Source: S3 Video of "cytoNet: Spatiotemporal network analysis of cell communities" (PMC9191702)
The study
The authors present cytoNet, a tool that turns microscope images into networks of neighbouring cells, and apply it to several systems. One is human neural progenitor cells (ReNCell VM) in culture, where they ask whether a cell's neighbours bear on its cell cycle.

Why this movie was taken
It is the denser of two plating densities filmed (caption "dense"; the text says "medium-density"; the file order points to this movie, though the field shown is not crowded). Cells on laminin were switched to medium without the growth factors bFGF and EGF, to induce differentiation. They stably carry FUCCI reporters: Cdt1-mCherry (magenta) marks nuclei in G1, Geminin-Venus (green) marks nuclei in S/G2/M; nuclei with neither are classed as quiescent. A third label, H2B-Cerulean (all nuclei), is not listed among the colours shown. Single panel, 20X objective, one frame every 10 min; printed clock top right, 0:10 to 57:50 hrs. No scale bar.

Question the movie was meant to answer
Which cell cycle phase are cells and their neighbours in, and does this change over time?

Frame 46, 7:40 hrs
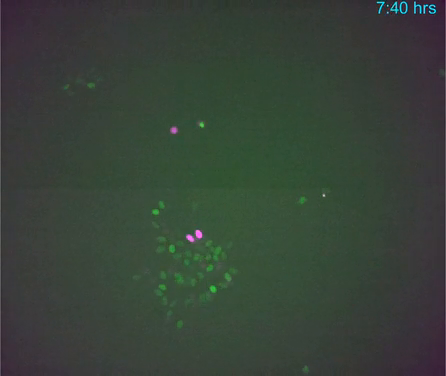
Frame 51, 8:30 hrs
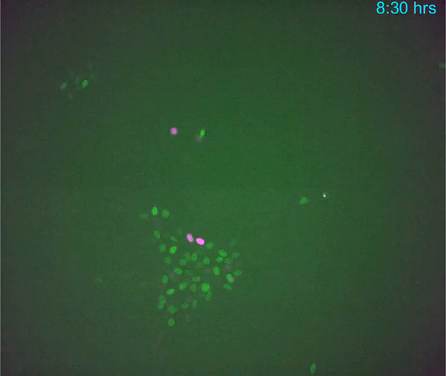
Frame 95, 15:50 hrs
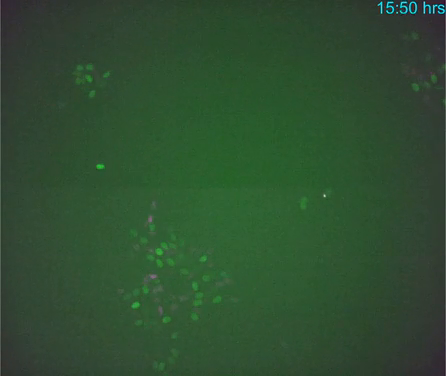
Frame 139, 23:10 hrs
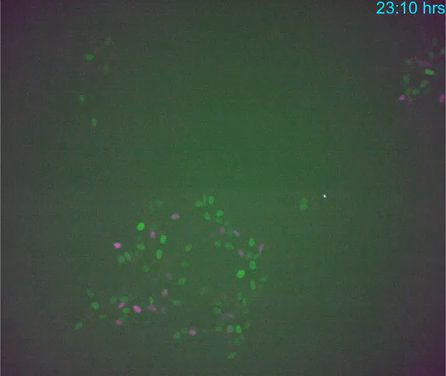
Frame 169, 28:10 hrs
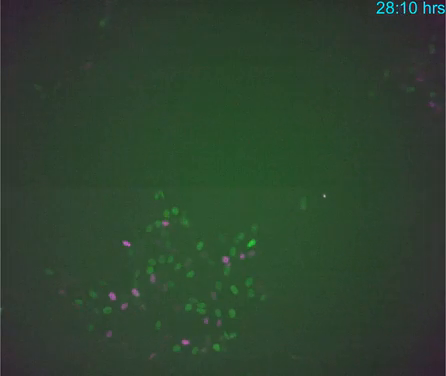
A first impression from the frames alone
A solitary cell stops moving and holds weak Geminin for roughly 40 hours without a visible division. Seen: after arriving near the speck at about 5-6 h, this cell stays in essentially the same place in sheet after sheet, still evident at 38:00, faint by 39:00-39:40 and barely detectable near 47:50. I see no split and no Cdt1 signal. Other Geminin cells migrate, and several go dark through division within hours. Known: sustained Geminin means APC/C stays inactive, and normal S/G2/M does not last this long. Inference: it could be arrested in S or G2 (DNA damage, isolation), a non-dividing cell with stable reporter, or a dead or autofluorescent remnant. A dead remnant is quite plausible given the immobility. Either way it would be scored as S/G2/M throughout. The notes do not mention it.

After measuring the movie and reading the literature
Dead cell keeps its "dividing" colour for 34 hours
A lone cell that looked stuck in the dividing part of its cycle is very probably dead: it rounded up, stopped moving and its green marker spread from the nucleus into a swelling, yet the analysis kept counting it first as cycling and then mostly as quiescent.

Death was not tested directly: there is no viability stain and no raw H2B channel. What follows is one cell, read from movement, shape and where its marker goes.

The first reader saw a lone Geminin-positive cell sit still for some 40 hours and asked whether it was arrested or dead. The stillness is real. The companion phase-contrast movie (S4) points to death. A spindly, migrating, green cell withdraws its processes, rounds up at about 5 h and comes to rest near a debris speck. No process is seen again. It stays in place for the remaining 52 h, and from about 10 h a swelling grows on its lower side.

The most telling measurement is where the green goes. Between frames 36-47 and 84-95 the nuclear lobe falls from 39 to 18 units while the swelling rises from 5 to 16. Total Venus is noisy but falls at most about 30% before 32 h, far less than the nuclear lobe. Loss of nuclear confinement inside a still-sealed body would give this; that mechanism is inferred. Green is gone by about 45 h, with no division and no Cdt1 phase. The faint object seen later is grey in all channels.

The published overlay labels this body S/G2/M for about 34 h, then mostly quiescent. Other rounded lone cells behave differently. One kept its G1 colour for hours, then dropped from 114 to 9 between frames 51 and 54, at a time when bodies at that site may also have shifted. Its counterpart in the sparse field dropped from 32 to 13 between frames 52 and 55, and was labelled quiescent to the end. A third, beside the speck, was labelled mostly quiescent until lost at about frame 146. So long Geminin retention is 1 of 4.

Several measurements go against a neat story. The sparse-field cell's mCherry rose after rounding, from 14 to 43. A neighbour rounded and re-spread. No unlinked green outline in the sparse field was stationary, 0 of 267 node-frames. Immobile nodes in general are common: 514 of 1533 unlinked node-frames in the sparse movie and 1135 of 7169 here, including the speck, against 0 of 777 and 2 of 3621 at shifted positions. Immobility there was not shown to be death case by case.

The Methods give no filter for dead cells, and the passages retrieved do not discuss death. That dying cells lose FUCCI as membranes become permeable is in print (PMC3277280); this cell is a slow exception. It is a caution about unfiltered phase labels, not new cell-cycle biology. Whether it altered the similarity score was not tested.

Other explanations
1. Living cell arrested in S or G2 (0.07). For: Venus retained, outer membrane apparently sealed. Against: no process or movement for 52 h, swelling, Venus no longer confined to the nucleus, ends colourless without division or Cdt1.
2. Mitotic arrest or failed mitosis as the route into death (0.2, overlapping the main reading). For: rounding while Geminin is high, elongated two-lobed Venus at frames 33-34. Against: no plate or daughters resolvable. Not testable at this resolution.
3. Autofluorescent remnant (under 0.03 for the green phase): green before rounding and in one channel. It may explain the late grey residue.
4. Different cells in turn (under 0.02): a second cell settles beside the speck at frames 35-50 but stays distinct.
5. Display artefact (under 0.02): blank-site SD about 0.6-0.7 against contrast of 20-40.

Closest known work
Nearest: PMC3277280 (Sakaue-Sawano 2011; passages opened) states that Fucci components leave dying cells as membranes become permeable, and counts cells lacking Fucci as dead. Same principle. What is left as new: 1 presumed corpse that kept the S/G2/M colour about 34 h, with Venus redistributing into a swelling, and the labels given to it by a published graph.
PMC6304118 (passages opened): population FUCCI ratios change dramatically on cell death; drug-treated HeLa, no single-corpse retention in the passages read.
PMC7271993 (passages opened): geminin reporter with time of death after TRAIL; post-death colour not addressed in the passages read.
PMC9258891 FUCCItrack (opened): no match for dead, death, debris, apopto or dying.
PMC9179342 (passages opened): general statement that density affects NPC survival and fate; no lone-cell death imaging.
PMC6100089 (search listing only, not opened): GFP as a viability readout.

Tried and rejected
The automatic backward track followed another cell and was discarded; frames 18-34 were followed by eye. The first measuring script failed on an import. Contrast at one other persistent sparse-field site (472,398) showed no colour in either channel, so it does not support colour retention. The effect on the published similarity score was not computed: overlay nodes are merged, and unlinked nodes can act only through the population fraction. That isolated cells die more often was not tested with a denominator and is not claimed. Stationary unlinked nodes include the debris speck here and may include slow live cells; sites were only partly checked by eye.

